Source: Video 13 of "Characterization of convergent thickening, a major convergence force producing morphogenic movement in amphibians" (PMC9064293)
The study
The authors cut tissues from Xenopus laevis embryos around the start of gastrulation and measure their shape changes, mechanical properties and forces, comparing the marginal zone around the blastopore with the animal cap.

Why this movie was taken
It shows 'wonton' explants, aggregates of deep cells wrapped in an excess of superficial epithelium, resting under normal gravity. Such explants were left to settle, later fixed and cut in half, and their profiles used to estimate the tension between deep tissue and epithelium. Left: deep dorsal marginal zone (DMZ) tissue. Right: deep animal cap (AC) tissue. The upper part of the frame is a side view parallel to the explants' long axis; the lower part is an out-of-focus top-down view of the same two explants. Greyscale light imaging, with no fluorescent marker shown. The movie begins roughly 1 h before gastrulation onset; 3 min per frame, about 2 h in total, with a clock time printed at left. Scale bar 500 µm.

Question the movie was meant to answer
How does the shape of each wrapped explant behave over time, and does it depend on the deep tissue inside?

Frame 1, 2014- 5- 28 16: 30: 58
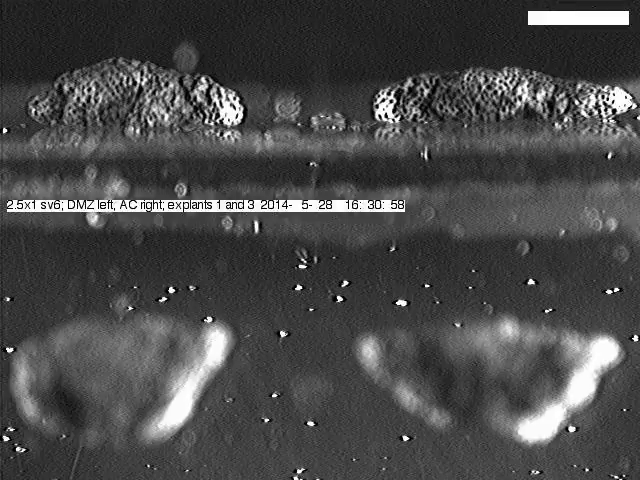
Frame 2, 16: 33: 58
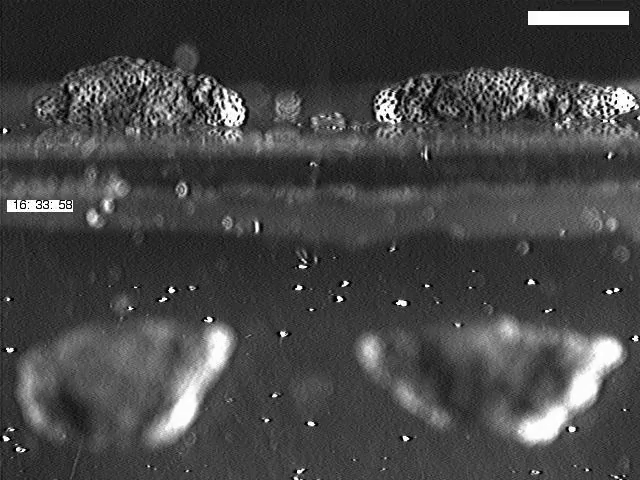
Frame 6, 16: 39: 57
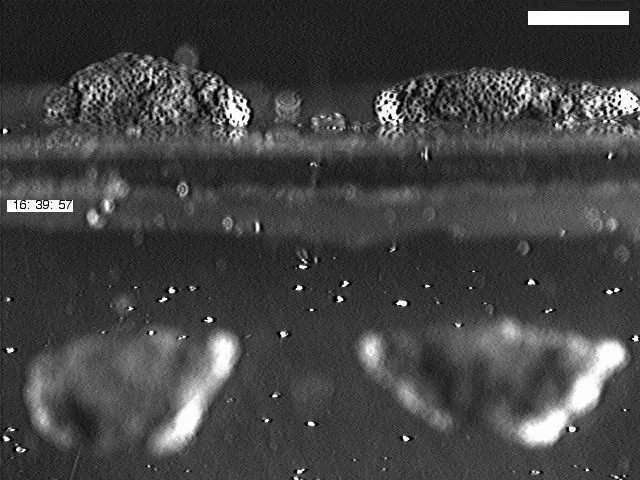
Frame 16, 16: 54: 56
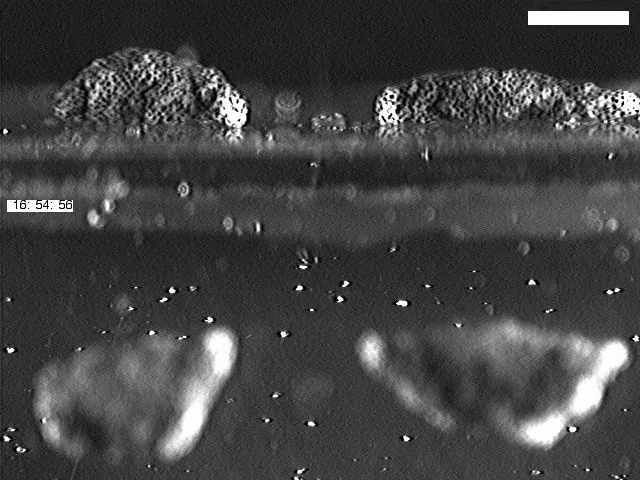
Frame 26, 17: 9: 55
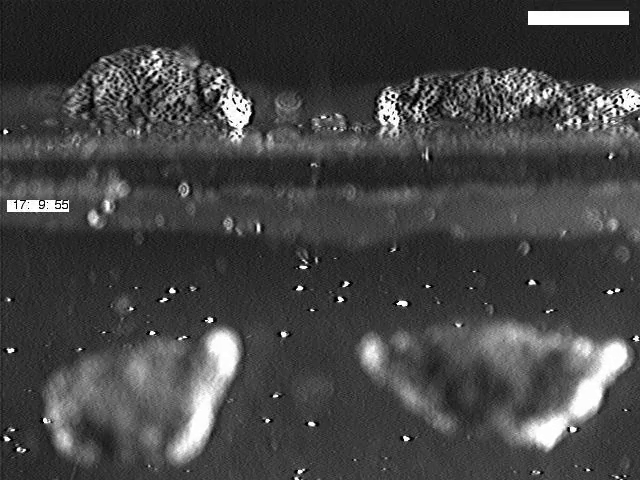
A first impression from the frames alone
The DMZ packet compacts into a tall dome before the expected onset of gastrulation while the AC packet stays flat. Seen: the DMZ packet goes from a little over 1 mm long and about 330 µm high toward about 900 µm and 450 µm. Most of the shortening is done by about 17:24, while the AC packet stays near 300 µm high. The background places gastrulation onset near 17:30. Inference: the mechanical difference at the deep-epithelial boundary may already exist before gastrulation movements begin. Wound recovery, different starting folds or different covering could also produce it. One pair is shown and no tension is measured.

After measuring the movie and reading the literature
Mesoderm packet rounds up before gastrulation; ectoderm packet stays flat
In the one pair filmed, a packet of future mesoderm wrapped in embryo skin does most of its shortening and rising before the stated start of gastrulation while a packet of animal cap cells stays flat; the cause is not tested in the movie, and the paper already reports an early mechanical difference from force measurements.

The tests that would decide the cause, swapped or matched packets and sections of the inner boundary, cannot be run on these files. What follows is one pair.

A wrapped packet of cells resting on a dish behaves somewhat like a heavy drop: more tension at its boundary makes a taller dome. In Video 13 the packet with future dorsal mesoderm (1 of 1) shortens from 1089 µm to about 925 µm by 17:24 and about 870 µm later, and rises from 327 to 406 and then 441 µm. Across five thresholds, 58-81% of the shortening and 68-79% of the rise are done by 17:24. The animal cap packet (1 of 1) varies by only 20-30 µm in height and does not shorten from above. Its side length is cropped.

The movie shows no start. Shortening is fastest in the first frames and slows with a time constant of about 34 minutes, as expected of a packet relaxing after assembly. The packets also began with different shapes. So the pair shows a difference in behaviour, but not whether tension, folding, healing or sticking caused it.

Other movies help little. No other one pairs the two kinds of wonton. A mesoderm wonton under a plate shortens, 1428 to 1312 µm, and its middle is taller after release while its shoulders are not. Naked animal cap cells, at a later stage, do round up over two hours, which speaks against animal cap tissue being simply unable to round.

The paper already contains the first reader's inference. It reports tension in mesoderm wontons rising between G-1 h and G0 and none in animal cap, with Fig 5C showing mesoderm higher before gastrulation. Push-back force starts to rise at G-41 min on average in mesoderm wontons, seven explants, while animal cap sandwiches weaken. Fig 4C shows epithelium contracting on mesoderm and spreading on ectoderm from about the same time.

Some of the paper's data go the other way for the earliest time. Drop-shape analysis finds mesoderm at G-1 h no higher than animal cap (Fig 5H), and two explants gave no thickening force before stage 10-. The authors prefer their compression values. A difference shortly before gastrulation is therefore supported by replicated measurements; a difference at the very start of this movie is not settled.

The nearest known work is the source paper itself. What is left as new is a length and height curve for one pair. Interest is low.

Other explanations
R1. Generic relaxation, wound closure and different starting folds. For: fastest at frame 1, no onset, unequal start; early IMZ and NIMZ convergence rates do not differ significantly before stage 10- (p=0.12); no thickening force before stage 10- (n=2). Against: AC changes height by only 20-30 µm. Sole cause 0.25.
R2. AC actively resists rounding by epiboly-like spreading. For: AC sandwiches lose push-back force from G-0.7 h (n=4, data not shown in the paper); epithelium spreads on NIMZ but contracts on IMZ in Fig 4C. Against: AC overhead length grows only 1-3%. Contributor 0.4, sole cause 0.08.
R3. AC stuck or pinned to the dish. For: left edge moves about 4 px or less. No direct test. Sole cause 0.1.
R4. Drift, focus or splice artefact. Against: drift corrected, five thresholds, separate overhead view. 0.02.

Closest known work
PMC9064293 (source, opened) is the nearest: same explants, same DMZ and AC comparison, pre-G0 timing, measured as tension and force with replicates. Left as new: only an unplotted length and height curve for one pair. PMC5896886 (passages opened): convergence force of marginal zone explants; different assay; no DMZ against AC packet shape in the passages read. PMC5450835 (zebrafish tissue surface tension; abstract opening only) and PMC7815211 (Xenopus ectoderm and mesoderm contractility; abstract opening only): related, not the same test. David 2009 and Luu 2011, cited by the source, did not appear in the searches and were not read.

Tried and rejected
First segmentation merged explants with their reflection. Two overhead convex-hull outlines took in debris or split the AC explant; fixed-row edges replaced them. A change of DMZ rate near G-0.7 h was looked for: height pauses at about 24-36 min and then rises, but by a few pixels in one explant, so no claim. The first Video 15 height attempt failed because of my crop; repeated by column in a check, with mixed result (middle up, shoulders lower or unchanged). My earlier wording that about 70% of both changes precede G0 was replaced by the threshold ranges of a check.

